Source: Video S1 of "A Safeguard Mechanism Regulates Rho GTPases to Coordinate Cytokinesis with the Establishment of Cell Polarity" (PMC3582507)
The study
The authors study Gps1, a bud neck protein of Saccharomyces cerevisiae, and ask how it relates to the Rho GTPases Rho1 and Cdc42 around cytokinesis. They compare wild-type cells with cells lacking GPS1 by live imaging, electron microscopy and genetics.

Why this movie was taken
It is the wild-type reference for Rho1 localization; a companion movie shows a gps1 deletion cell. Three panels show the same field: left, phase contrast; middle, GFP-Rho1 (expressed from the RHO1 promoter in cells that also carry untagged Rho1); right, Myo1-3Cherry, the myosin II of the actomyosin ring, used as a marker for ring contraction. Both fluorescence channels are shown in grey. For image preparation, the methods say 3-5 z-sections were maximum-projected. The file has 20 frames of 180 by 60 pixels. No clock or scale bar is visible in the two frames seen, and the frame interval is not stated for this movie.

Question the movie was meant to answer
Where is GFP-Rho1 in a wild-type cell over time, and how does its distribution relate to the Myo1 signal?

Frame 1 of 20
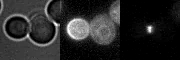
A budding yeast cell is approaching division, with a large bud (the smaller, left-hand body) still joined to its mother by the neck. There, the myosin II Myo1 forms a ring with actin whose contraction guides the closing membrane and the primary septum. From other work, Rho1 is a lipid-anchored GTPase that, when GTP-bound, activates the formins, Pkc1 and the β-glucan synthase, so its location helps decide where wall is built. It normally serves bud growth first, then cytokinesis and the secondary septum. The movie asks when GFP-Rho1 reaches the neck relative to Myo1 contraction, and whether it stays once Myo1 is gone. The tag reports total Rho1, not its active form.

Now the ring is present: Myo1 is a compact, two-lobed spot at the neck, as expected of a ring seen edge-on. One frame cannot show whether contraction has begun. GFP-Rho1 is much stronger in the bud than in the mother and lines the bud cortex, brightest on the side away from the neck, while the mother's signal is weak and mostly diffuse. The neck shows no clear Rho1 band. Probably the bud's Rho1 reflects polarized delivery during its growth, not yet redirected to the division site.

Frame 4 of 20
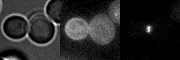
The bud is dismantling its polarized pool of Rho1 while the Myo1 ring is still in place. The GFP-Rho1 crescent lining the bud cortex away from the neck weakens step by step until the bud is almost evenly filled and only modestly brighter than the mother. Bleaching or display scaling may dim the signal, but neither readily explains the loss of the crescent relative to the bud's interior, or of the bud relative to its mother.

The bud has probably stopped directing secretion to its cortex, so that Rho1 is internalized or released from the membrane and less is delivered there. In other work, falling mitotic Cdk activity ends bud growth and turns actin cables and vesicles toward the neck. Here the neck region now carries a faint bridge of Rho1 signal but no distinct band, so arrival is only hinted at. Myo1 remains two-lobed with nearly unchanged length: clear contraction has not begun, and cortical Rho1 loss precedes it.

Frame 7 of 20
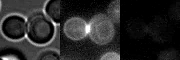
The cell is carrying out cytokinesis, with Rho1 gathering at the neck as the Myo1 ring contracts and disassembles. GFP-Rho1 first forms a weak band across the neck at frame 5, when the ring is still present but has already lost over a third of its Myo1 signal and become more compact. Rho1 then brightens sharply as Myo1 shrinks to a faint dot at frame 6, and is strongest at frame 7, once Myo1 is gone. Bleaching alone would not narrow the ring before its loss.

Rho1 does not shrink inward with the ring: it spans the whole neck, as expected if it sits on the new plasma membranes of both cells, though their two layers are not resolved. In other work, polo kinase and Rho1 GEFs recruit Rho1 early, and after contraction its membrane-binding tail and PI(4,5)P2 hold it there (PMC4884668). Vesicle delivery probably adds more. Here Rho1 is placed to drive secondary septum synthesis, but location is not activity: Cyk3 is reported to inhibit Rho1 during contraction, so that the secondary septum is not made too early (PMC4884668). The neck indentations also look sharper in phase contrast, but that changes with focus and is weak evidence that the cells have partitioned.

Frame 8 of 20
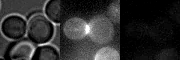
The division site holds its Rho1 after the Myo1 ring has gone. GFP-Rho1 still forms a strong band between mother and bud, while Myo1 has no detectable focus at the neck, so keeping Rho1 there does not require a visible myosin ring. The band's slightly more ragged outline is not good evidence of loss or splitting: its core is near display saturation, and the softer cell edges and changed phase-contrast halos suggest a focus shift, which could also explain the weaker cortical outline in both cells.

Probably Rho1 is now retained by neck-associated proteins and by lipids in the new membranes, with continued vesicle delivery; Gps1 is a candidate anchor, but this wild-type cell alone cannot test that. Rho1 placed here could keep stimulating glucan synthesis as the secondary septa are built. The mother and bud remain side by side, so loss of the ring has not led to visible separation.

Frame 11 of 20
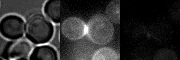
The division site keeps its Rho1 well past the end of ring contraction. The GFP-Rho1 band stays strong in every frame and still spans the neck, with only small changes in shape, so this is persistent retention rather than a brief pulse, although its saturated core would hide modest changes. Rho1 is probably still bound at the neck membranes while the secondary septa are completed. In phase contrast the boundary becomes a dark line between two paler ones, which fits a wall dividing the cells, but refocusing may contribute, and mother and daughter remain attached.

The mother may also be starting to prepare its next cycle. A very faint Myo1 focus appears just off the old neck, on the mother's side, in the last two frames. In other work, haploid yeast place new septins, and hence the next myosin ring, beside the previous division site (PMC10617600). This focus is close to noise and could be remnant Myo1, so later frames must show whether it strengthens. Rho1 does not yet mark a bud site: it trails from the band along the mother's flank there, but at least as strongly along the daughter's matching flank, which has no Myo1 focus. It is more likely spread from the division site in both cells.

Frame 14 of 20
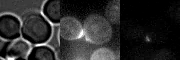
The mother and daughter are separating, and their Rho1 pools are parting with them. The single neck band, still one piece at frame 12, becomes a strong patch that stays with the daughter's cortex and a weaker one on the mother. The daughter's patch swings round its cortex by roughly 20 degrees toward the side of the new Myo1 focus, as the two Rho1-labelled faces open on that side while the cells stay in contact on the other. In other work, a chitinase and glucanases partly degrade the septum to free the daughter (PMC4884668); here pressure from the crowding neighbours may help turn the cells. The labelled membranes are now resolved as two surfaces.

The mother is probably starting its next cycle. The doubtful Myo1 focus is unmistakable from frame 12 and persists as a short bar beside the old neck, so remnant Myo1 is now unlikely. The mother's flank Rho1 concentrates into a patch at the same place only by frame 14, after Myo1 is already there. This fits axial bud-site assembly in a haploid, with Cdc42-directed polarity bringing Rho1 for new wall growth, though no bud is visible. The daughter shows no Myo1 in the part still in view, so its Rho1 is probably retained from division rather than marking a new bud.

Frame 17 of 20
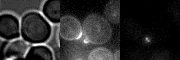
The mother has started a new bud beside the old division site, while the daughter shows none in the part still in view. The mother's flank patch of GFP-Rho1 changes from a smear along the cortex into a small bump, and by now a bright cup outlines a tiny outgrowth. As it forms, the faint Rho1 line left on the mother's division face fades, so the mother's cortical Rho1 is now mostly at the bud. Myo1 sits at its base on the mother's side, as a short bar with two close spots, as expected of a new ring at the nascent neck seen edge-on. This supports the earlier bud-site reading. Phase contrast barely shows the bud, wedged among neighbours.

Cdc42-directed actin cables are probably delivering vesicles and Rho1 to the bud tip, where Rho1 can support glucan synthesis as the wall expands. The ring now waits at the base for the next cytokinesis.

The daughter still holds a strong Rho1 crescent on its former division side, with no Myo1 focus, so that pool probably remains from division, although early polarization cannot be excluded. In other work, the first part of G1 lasts much longer in daughters than in mothers (PMC7328677), which fits the mother budding first.

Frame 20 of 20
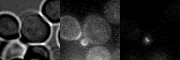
The mother's new bud is growing, and its Rho1 is moving outward with it. The GFP-Rho1 cup enlarges over successive frames into a small, rounded body with signal around its outline, while Myo1 stays at its base as a paired or short bar-like focus. The offset between the bud's centre and the ring more than doubles while the ring hardly moves, which fits surface expansion beyond a fixed neck, and the bud now begins to show in phase contrast as a dark bulge among the neighbours. Rho1 is probably being delivered with secretory vesicles and spread over more membrane, which could explain why the bud's peak signal softens.

The daughter's crescent on its former division side becomes thinner and loses about a quarter of its peak signal but is not gone. The interiors of both cells change much less, so bleaching explains little of this loss. With still no Myo1 focus or outgrowth in the part of the daughter in view, this favours a slowly dispersing division remnant over a new bud site. In this wild-type cell, then, Rho1 outlasts the contracted Myo1 ring by many frames, and the daughter's old division side still carries some as the mother's next bud grows.

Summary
Rho1 directs wall synthesis to wherever membrane holds it, and this wild-type cell moves it between sites as division proceeds. Frame interval is unknown, so times are frame numbers. At frame 1 GFP-Rho1 lines the large bud's cortex, while the Myo1 ring sits at the neck. By frame 4 the cortical pool has largely dispersed, before clear ring contraction. Over frames 5–7 Rho1 gathers across the neck as Myo1 narrows and disappears, consistent with a switch from bud growth to septum building. The band persists as one piece through frame 12. By frame 14 mother and daughter are parting, each with Rho1 on its division side, more on the daughter. Meanwhile the mother assembles new Myo1 beside the old neck, faintly from about frame 10 and clearly from frame 12, and Rho1 concentrates there by frame 14. Rho1 outlines a tiny bud there by frame 17, which enlarges by frame 20. Cdc42 polarity and vesicle delivery probably drive these moves, but neither is imaged.

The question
This movie answers the localization question clearly for one cell. GFP-Rho1 moves from the bud cortex (frame 1) to the neck, where a weak band forms at frame 5 while a dimming Myo1 ring is still present. It becomes strong as Myo1 vanishes (frames 6–7), spans the neck rather than shrinking with the ring, and stays near display saturation through frame 12, so no single peak frame can be named. It then divides between the separating cells (frame 14), with a daughter remnant still visible at frame 20. Rho1 retention therefore does not require a visible Myo1 ring. In the companion gps1Δ cell, Rho1 also reaches the neck as Myo1 vanishes, but the band fades within about three frames, which fits a role for Gps1 in retention rather than arrival; that is one cell of each kind. The movie does not show Rho1 activity or exact timing in minutes, and part of the daughter leaves the field late on.

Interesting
First, the daughter keeps more division-site Rho1 than the mother (frames 14–20). It could reflect slower removal, daughter-specific wall repair, or diversion of the mother's pool to its adjacent new bud. Confidence is moderate, since tilt and focus affect brightness. Test by quantifying full z-stacks in many cells, with photobleaching of each side and a Rho1-GTP reporter.

Second, bud-cortex Rho1 falls before a strong neck band forms (frames 1–7). The neck pool might come from recycled cortical Rho1 or from newly delivered protein. The order is fairly certain, the source unknown. Test by photoconverting bud Rho1 and by blocking endocytosis or exocytosis.

Third, the mother's new Myo1 site forms beside the old neck while Rho1 is still strong there (frames 12–14). In other work, Rga1 and the Gps1–Nba1–Nis1 complex inhibit Cdc42 at the division site (PMC7328677), while landmarks place new polarity next door. The position is clear; that this exclusion acts here is a guess. Test by imaging a Cdc42-GTP reporter with Rho1, with and without axial landmarks or these inhibitors.

